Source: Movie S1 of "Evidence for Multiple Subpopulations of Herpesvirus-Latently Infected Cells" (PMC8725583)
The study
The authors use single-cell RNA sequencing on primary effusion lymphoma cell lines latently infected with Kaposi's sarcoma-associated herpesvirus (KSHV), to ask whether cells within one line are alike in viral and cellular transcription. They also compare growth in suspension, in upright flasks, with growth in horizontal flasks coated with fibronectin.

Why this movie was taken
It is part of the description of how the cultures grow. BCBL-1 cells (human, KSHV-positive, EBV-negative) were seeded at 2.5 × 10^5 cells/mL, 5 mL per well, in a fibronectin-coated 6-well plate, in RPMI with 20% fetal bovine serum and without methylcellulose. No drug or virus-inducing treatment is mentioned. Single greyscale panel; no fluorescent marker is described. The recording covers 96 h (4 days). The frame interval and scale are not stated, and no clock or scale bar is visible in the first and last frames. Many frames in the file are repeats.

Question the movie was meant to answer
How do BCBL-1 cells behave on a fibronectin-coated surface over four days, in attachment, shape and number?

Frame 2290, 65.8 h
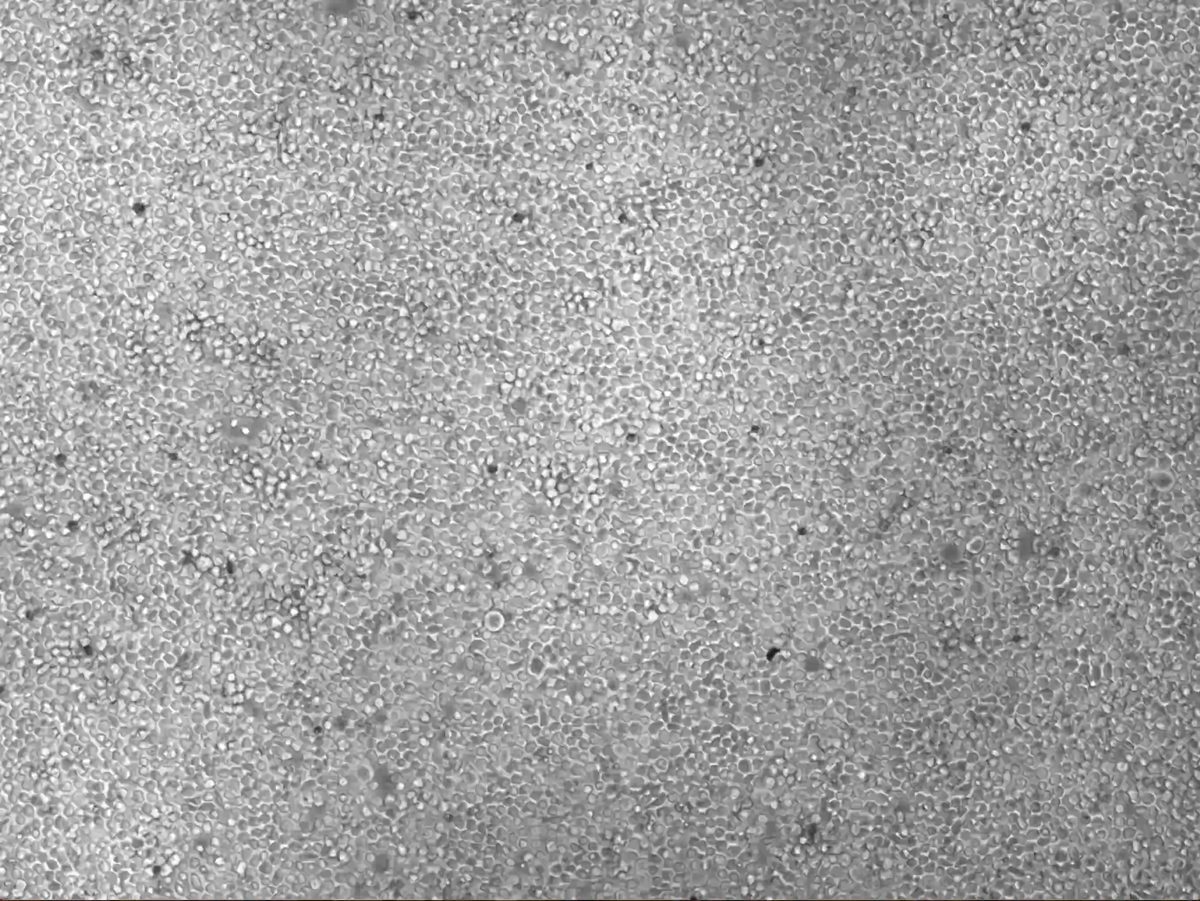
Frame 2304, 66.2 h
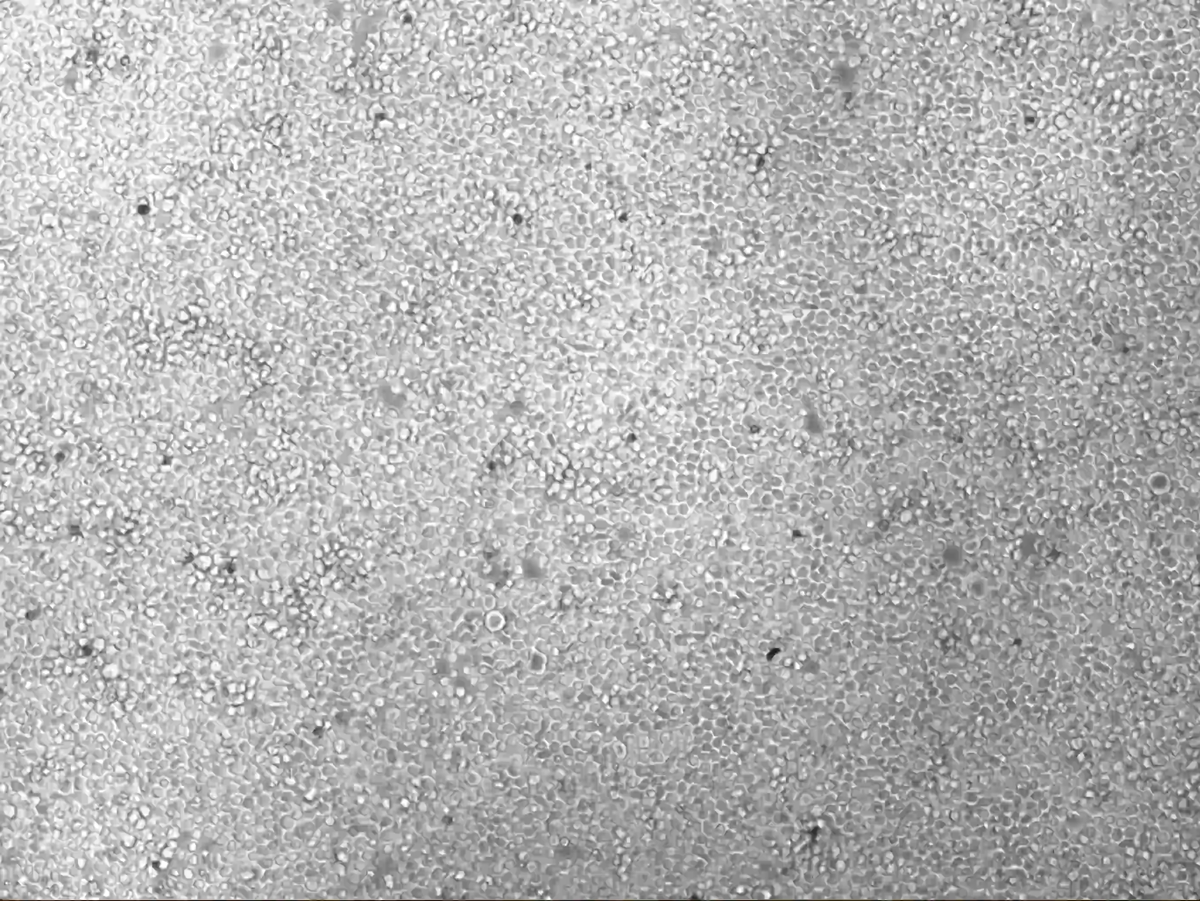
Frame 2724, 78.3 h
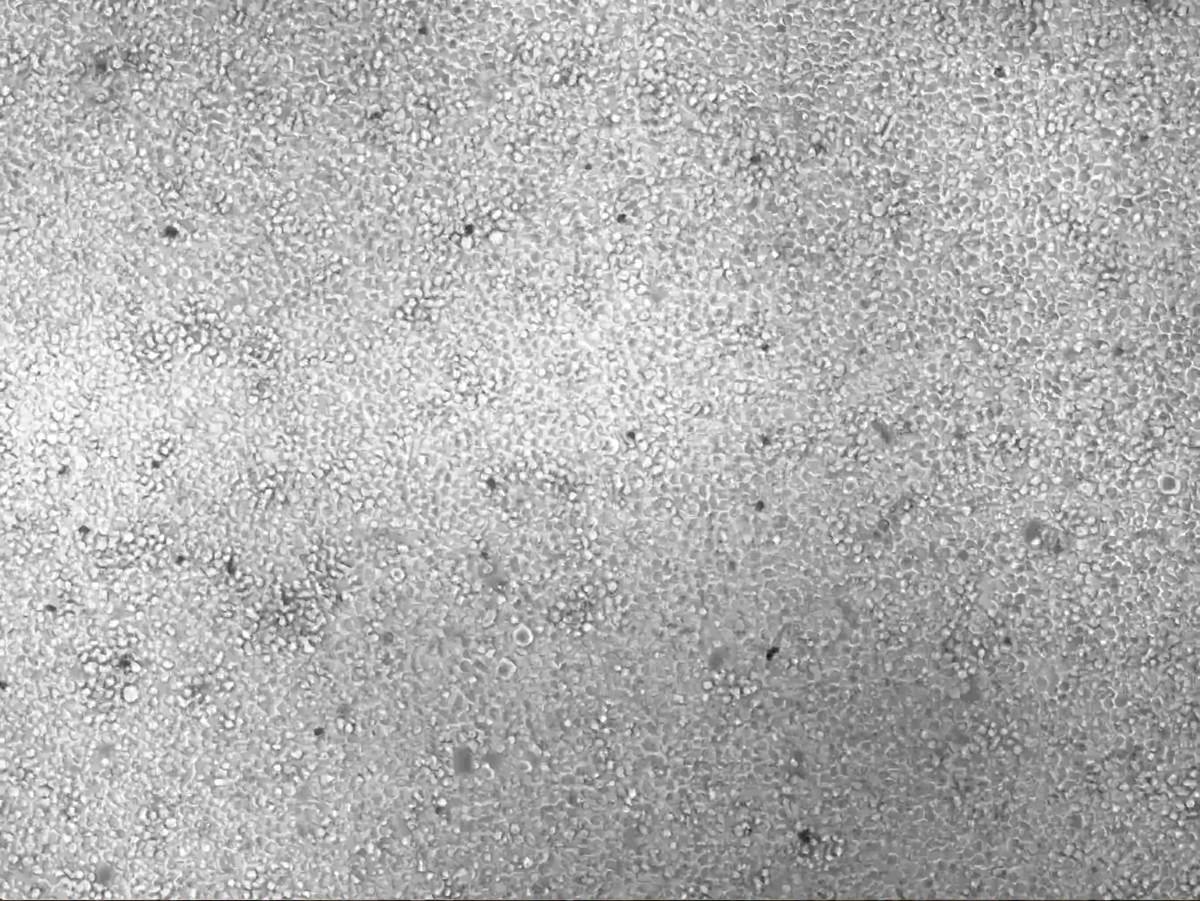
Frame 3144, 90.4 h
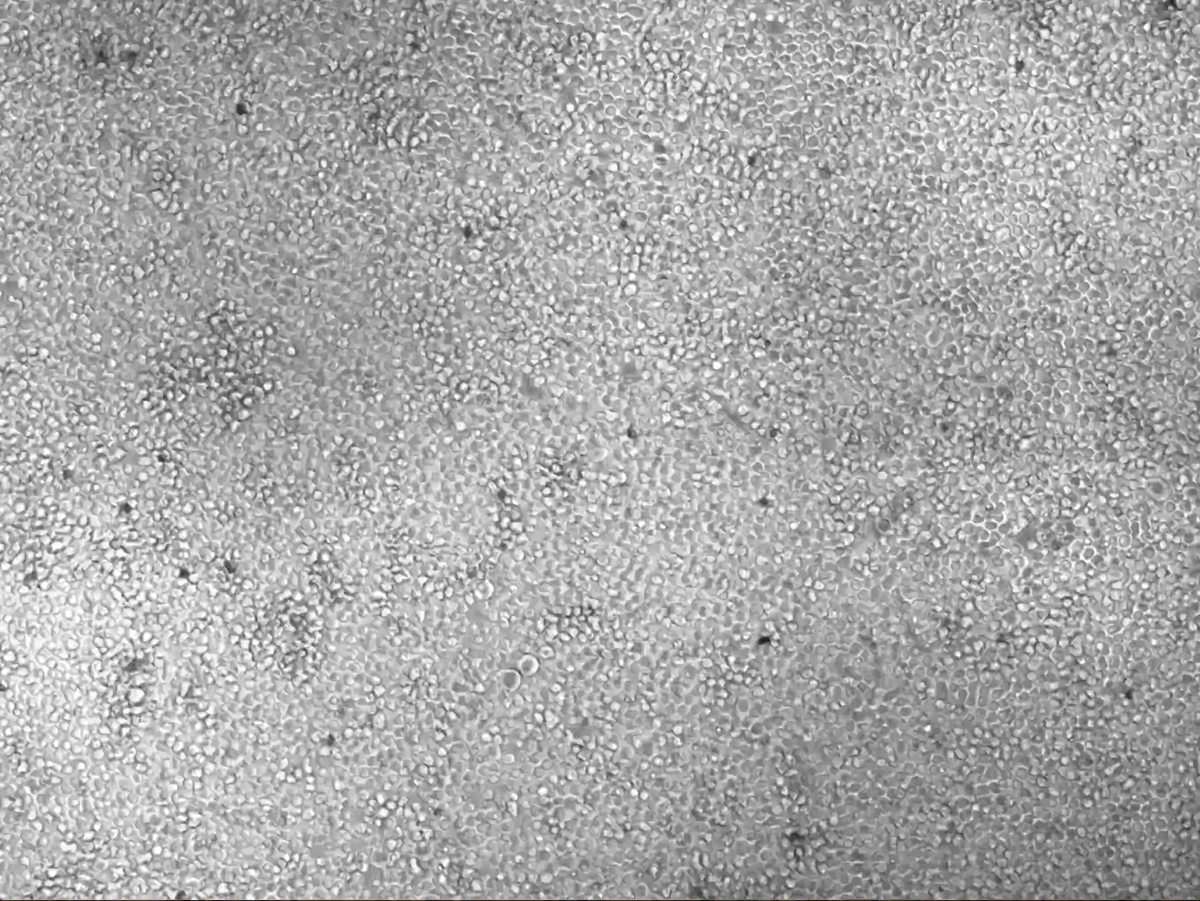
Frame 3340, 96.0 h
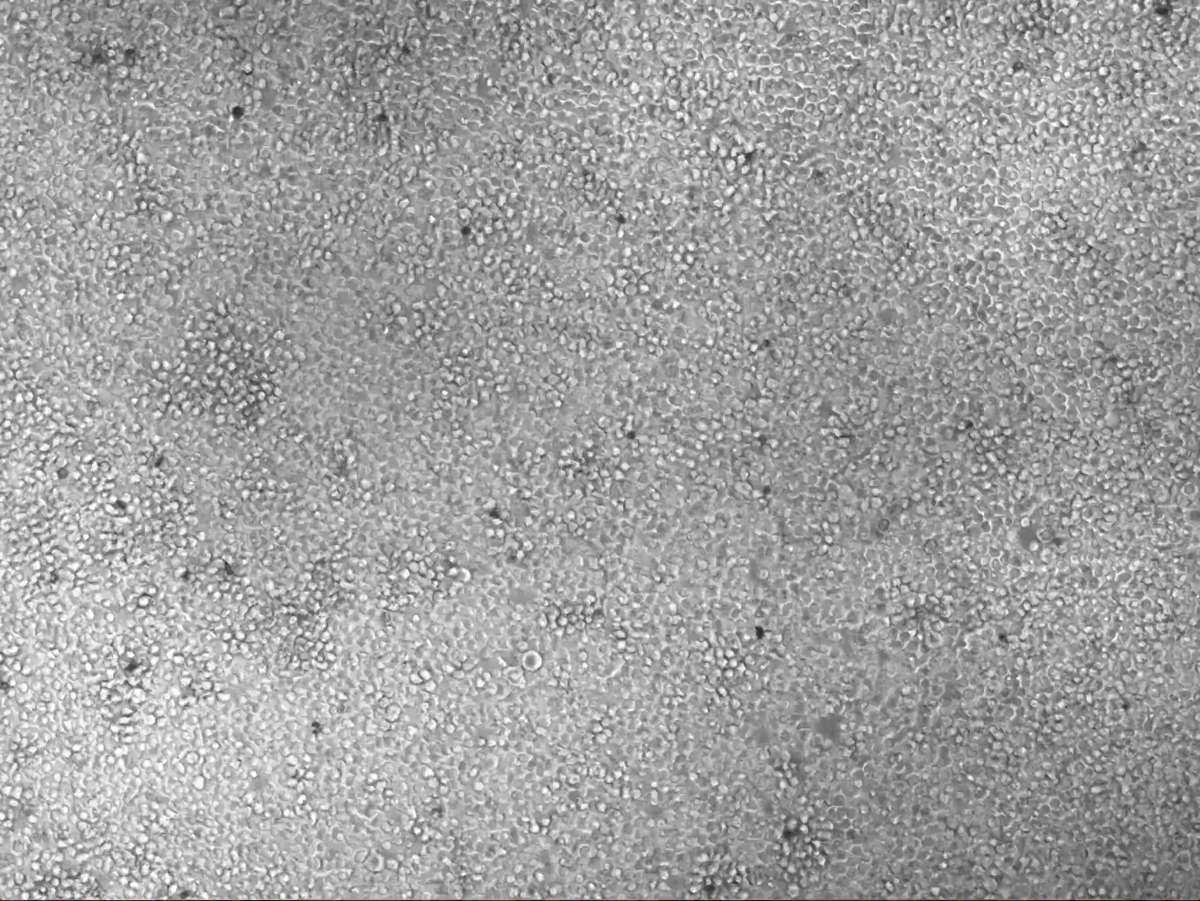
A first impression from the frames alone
Rounded-cell pile compacts in the same few hours that a region of the confluent sheet slips. Seen: an open arc of rounded cells at 82 h merges by 85 to 86 h and is a compact, roughly round mass by 87.7 h, keeping that form to 96 h. Over the same hours the dark speck above it travels about ten cell diameters away from it, most of that between about 84 and 88 h. A second speck, stationary for about 80 h, shifts a couple of cell diameters the same way, while specks near the lower edge and on the left barely move. So this is neither stage drift nor whole-field flow. Inference: a stressed region of the layer may have yielded or detached, letting cells contract into an aggregate, as in dewetting of a weakly adherent sheet where cell-cell cohesion locally beats matrix adhesion. A disturbance of the medium that moved loose material is the main alternative; illumination over this region also changes at about this time.

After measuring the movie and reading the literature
Pile tightens; layer slip not shown
In a crowded dish of virus-infected lymphoma cells, one pile of rounded cells tightens at about the time a few specks of debris start to move, but measurements do not show that the cell layer itself slipped.

What could not be tested comes first. Convergence of cells on the pile cannot be measured, because neighbouring frames correlate at only 0.1-0.3, and there is one field and one movie.

The layer of BCBL-1 cells is closed by about 60 h. Rounded cells then sit in loose piles, with dark specks of debris or dead cells. The first reader saw one pile tighten while nearby specks moved, and proposed that part of the sheet slipped or dewetted.

What was seen is there. One of three piles measured tightens in this window: its radius is about 60 px from 66 to 87 h and 47-50 px afterwards. Speck A creeps right from about 79 h, then upward about 109 px, some ten cells, in 3.3 h. Of 19 tracked specks, two move more than 25 px between 84 and 88 h. The central speck, fixed until 79.7 h, leaves at 80 h; another fixed one leaves at 82.3 h; a third loosens only weakly; a fourth never moves. The stage did not drift.

The slip is not supported. A patch of texture right beside speck A stays within about 10 px from 83 to 86 h, while the speck rises about 80 px. Along the speck's path the surrounding texture matches better than at zero shift in only 2 of 8 steps. Ensemble correlation shows no flow. Of six specks within 200 px of the pile, one moves towards it, one away, and four hardly move.

Other measurements limit this. The comoving test has little power at this site, and by 88 h the patch can no longer be recognised. Texture peaks mostly lie nearer their old places, but no better than random places do. Cell texture in the upper left turned over unusually fast at 84-88 h, and two specks rose together. A narrow moving strip under the speck is therefore not excluded; I give slip 12%.

The coincidence is not special. A lower pile tightened from 60 to 39 px earlier and reopened, and unrelated boxes show drops nearly as large. The specks come loose hours apart, which argues against one event or a bump of the dish.

The best account is ordinary: piles of loosely held B cells merge, and motile cells displace debris. That cells do the pushing is inferred. Carriage of particles is known in amoebae, and clumping in transformed B cells. In the passages read and Figs 1, 4 and S3, the source paper reports only adhesion and expression. The observation stands; the slip is not shown.

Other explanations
SLIP OR DEWETTING OF PART OF THE SHEET. For: timing; low persistence in the upper left, 4th lowest of 936 overlapping box-times; A and D both rise; G moves 19 px towards the pile; the patch is not identifiable at 88 h. Against: patch beside A stays to 86 h; no displaced mosaic peak; 4 of 6 nearby specks hardly move; no hole seen in the frames viewed. A thin moving strip under A, narrower than the 90-120 px windows, is not excluded. About 12%.

LOCAL BURST OF CELL MOTILITY that both remodelled the pile and moved the speck, without slip. For: the persistence dip and A's long straight run. Against: one site, modest, affected by video compression. About 12%.

DISTURBANCE OF THE MEDIUM OR PLATE. For: several specks loosen within about 5 h; illumination here falls from 190 to 163 over 80-89 h. Against: A creeps for 3.3 h rather than jumping; release times differ. About 10%.

STAGE DRIFT, SPLICE OR FOCUS. Against: F fixed, mean step near 0. About 1%.

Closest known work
Nearest: PMC6364505 (opened, passages). Dictyostelium cells pick up and carry micro-cargo, alone or collectively. Same: motile cells displacing passive particles. Differs: amoebae, beads added on purpose; here debris on one crowded lymphoma layer, with carriage only inferred. Left as new: at most the late release of 2 of 4 long-fixed specks in a crowded BCBL-1 culture, unexplained.

PMC5705804 (opened, passages): EBV-transformed B cells clump, LFA-1/ICAM-1 being critical. Same: transformed B cells pile up. Differs: EBV lines, no time-lapse of piles.

PMC8786814 (opened, passages): theory of spreading or retraction of cohesive monolayers, the reader's proposed mechanism; no retracting edge was found here.

PMC8725583 (source, opened): adhesion only. Other searches found nothing closer (openings only).

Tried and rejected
Block image velocimetry: finds an imposed shift, but the median peak on real pairs is 0.16-0.28 against a null 99th percentile of 0.19, and shifts sit near zero; part may be stale compressed texture. No convergence claim made.

Small-cluster peak in a check (x 162-179, y 193-215 for 80-88 h): my first draft used this as the main evidence. The search box was limited and the 80 h peak may be the speck's halo, so it was re-tested with a wider search, which supports staying to 86 h only.

Thresholded pile area: too noisy. First tracking run printed nothing; rerun as a check. Early speck tracks before the layer closes are not trusted. Specks along y = 900 are border artefacts. 334 distinct frames among 570 decoded were used.

